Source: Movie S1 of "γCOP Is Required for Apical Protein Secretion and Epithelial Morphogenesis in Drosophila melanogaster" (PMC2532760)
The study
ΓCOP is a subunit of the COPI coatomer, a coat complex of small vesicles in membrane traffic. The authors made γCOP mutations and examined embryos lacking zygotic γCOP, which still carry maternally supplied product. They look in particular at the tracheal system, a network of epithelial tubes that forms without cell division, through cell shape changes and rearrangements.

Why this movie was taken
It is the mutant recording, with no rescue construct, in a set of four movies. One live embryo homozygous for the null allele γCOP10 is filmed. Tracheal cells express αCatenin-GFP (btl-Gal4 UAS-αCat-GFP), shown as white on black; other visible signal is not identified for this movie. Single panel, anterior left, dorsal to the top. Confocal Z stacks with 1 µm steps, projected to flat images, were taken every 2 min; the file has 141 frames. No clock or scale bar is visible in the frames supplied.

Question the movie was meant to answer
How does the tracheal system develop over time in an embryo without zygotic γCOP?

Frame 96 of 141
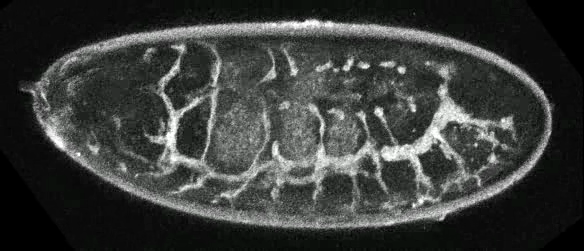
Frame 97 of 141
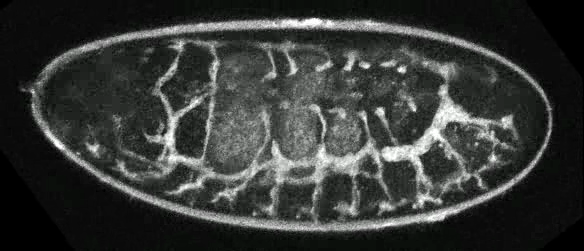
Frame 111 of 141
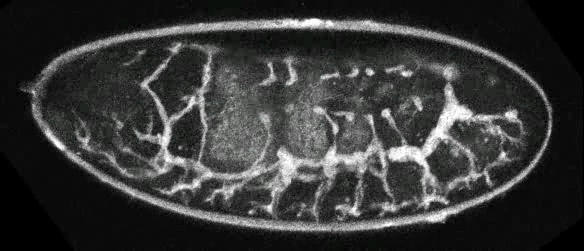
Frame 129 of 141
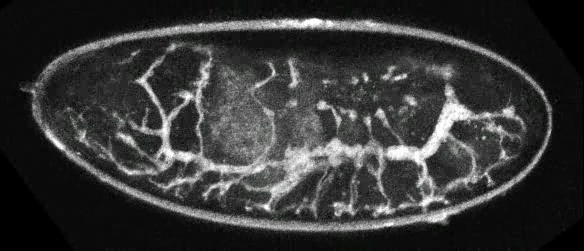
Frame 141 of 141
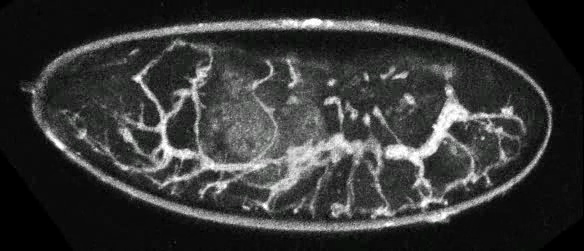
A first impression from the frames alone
Tip cells on both sides turn about 90 degrees and line up along the body axis, whether or not their stalks are attached. Seen: around frames 50-75 many tips are compact or point toward the midline. By about frames 105-121, those on the less fully seen side are elongated head-to-tail in a broken row. On the other side, an isolated cluster stretches anteriorly and the distal part of a still-attached mid-embryo branch bends into an L or hook. Because an attached branch also turns, stalk loss alone does not explain it. Established: tip cells normally follow Branchless/FGF and then meet their contralateral partner. Inference: tips that stall without a partner may follow a lengthwise track, such as the epidermal leading edge, cardioblast row or groove, or residual FGF. Defective closure could thus produce a secondary tracheal guidance defect.

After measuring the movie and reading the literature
Stalled airway tips lie lengthwise; few actually turn
In a fly embryo whose back fails to close, most unjoined airway tips on the far side lie along the body, but only one of five clearly turned to get there, and many tips in the rescued control also lie that way before joining.

What cannot be tested comes first. The movie has no marker for tip-cell type, epidermal edge, heart cells or FGF source, and no Z volumes, so no cause can be shown. Tip angles could be measured, and I repeated them with windows centred on each tip, because my first control angles were cut by the region's edge.

Tracheal dorsal branches normally join their opposite partners when the epidermis closes over the back. In this γCOP-null embryo closure is incomplete and several branches stay unjoined. The first reader proposed that tips then swing about 90 degrees to lie lengthwise from frame 97.

The pose is real, but a common turn is not. On the far side 4 of 5 tips are lengthwise at frame 96, but 3 of 5 already were at frame 60. One tip turns by both methods, mostly before frame 90. Two more turn by one method only, and one turns the opposite way. On the near side one attached branch gains an anterior hook, two others end steep, and the isolated cluster extends a process and withdraws it. The recording break at frames 96-97 does not cause this.

In the rescued embryo, 6 of 8 far tips are lengthwise before joining, and 4 of those 6 are steep by frame 52. Where only the trachea is rescued and closure still fails, 5 of 5 are lengthwise when measured first. So the pose needs neither stalled closure nor loss of tracheal γCOP.

My best reading, at about 60%, is that this is the usual head-to-tail pair of tip cells, foreshortened on the far flank and lasting longer where joining fails. PMC5117212 describes that pair, its anterior terminal cell, and tips fixed to the epidermal margin and carried by closure. Naming the anterior process a terminal cell is inference.

Some evidence goes against me. Two of the six lengthwise control tips do not steepen, and many tips are nearly round, so angles are noisy. Sustained turns toward lengthwise occur here only in closure-defective embryos (S1, and 1 of 3 tips in S4), against 0 of 8 in the control, although S3 also has 0 of 5. A small effect of failed closure therefore stays open.

One detail is unexplained. Two neighbouring far tips form one thin bar at frames 114-118 and then part. It is one event, perhaps same-side contact, which is known even in wild type (PMC7056964), or overlap in projection.

The source paper's Figure 4A shows such tips without comment, and the passages read do not discuss their angle. What is left as new is small.

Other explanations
1. Secondary guidance along a stalled edge, heart-cell row or residual FGF (first reader): about 15%. For: T1, the hook, possibly T2 and T5, the T1-T2 bar, and 1 of 3 in S4, against 0 of 8 in S2. Against: T3 reverses, the cluster retracts, S3 has the closure defect with 0 of 5 turning (they start lengthwise), and most tips are lengthwise before stalling. No marker.
2. Projection or rolling alone: about 15%. It may set the far-side pose in all four movies. It does not explain the near-side hook beside branches that end steep in the same view.
3. Contact with a same-side neighbour: about 5% as main cause; it may explain the T1-T2 bar. Same-side misfusion is known, also in controls and wild type (PMC7056964).
4. Loss of γCOP within the trachea: about 5%. S3, with tracheal γCOP restored, still has 5 of 5 lengthwise tips, so it is not needed for the pose. For the turn it is not excluded: S3 has 0 of 5 turns.

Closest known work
Nearest: PMC5117212 (passages opened). Dorsal branch tips hold a head-to-tail pair of cells; the terminal cell moves to the anterior side at late stage 14; tips are fixed at the dorsal epidermal margin and carried by closure; unfused esg-mutant cells keep elongating. Same: an anteriorly placed or elongated cell at an unfused tip. Left as new: only the angles of stalled tips in γCOP embryos with incomplete closure, and the brief T1-T2 bar.
PMC7056964 (passages opened): unfused, misguided and same-side misfused branches in Rab knockdown and control larvae. Differs: fixed larval endpoints.
PMC13260368 (passages opened): tip cells migrate right behind the epidermal leading edge, and closure and trunk displacement are coupled. Differs: concerns the trunk.
PMC2532760: source, passages opened.

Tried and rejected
The f96-97 break as cause: rejected, T1 runs through it. A row-wide turn: rejected, 1 of 5 firm and 1 of 5 reversed. Fixed-ROI control angles in S2: dropped as clipped, replaced by a check. My first claim that T2 does not turn: withdrawn, the methods disagree. Near-side S2 discs: two of three read lengthwise in several frames (n1 -9 to -62, n2 mostly -11 to 15) and n3 mostly steep, but the fits were not overlaid for checking and may include the bright midline line, so they are not used. T4 and T5 touch late and were not followed separately past f102 in a check. A check returned no output.

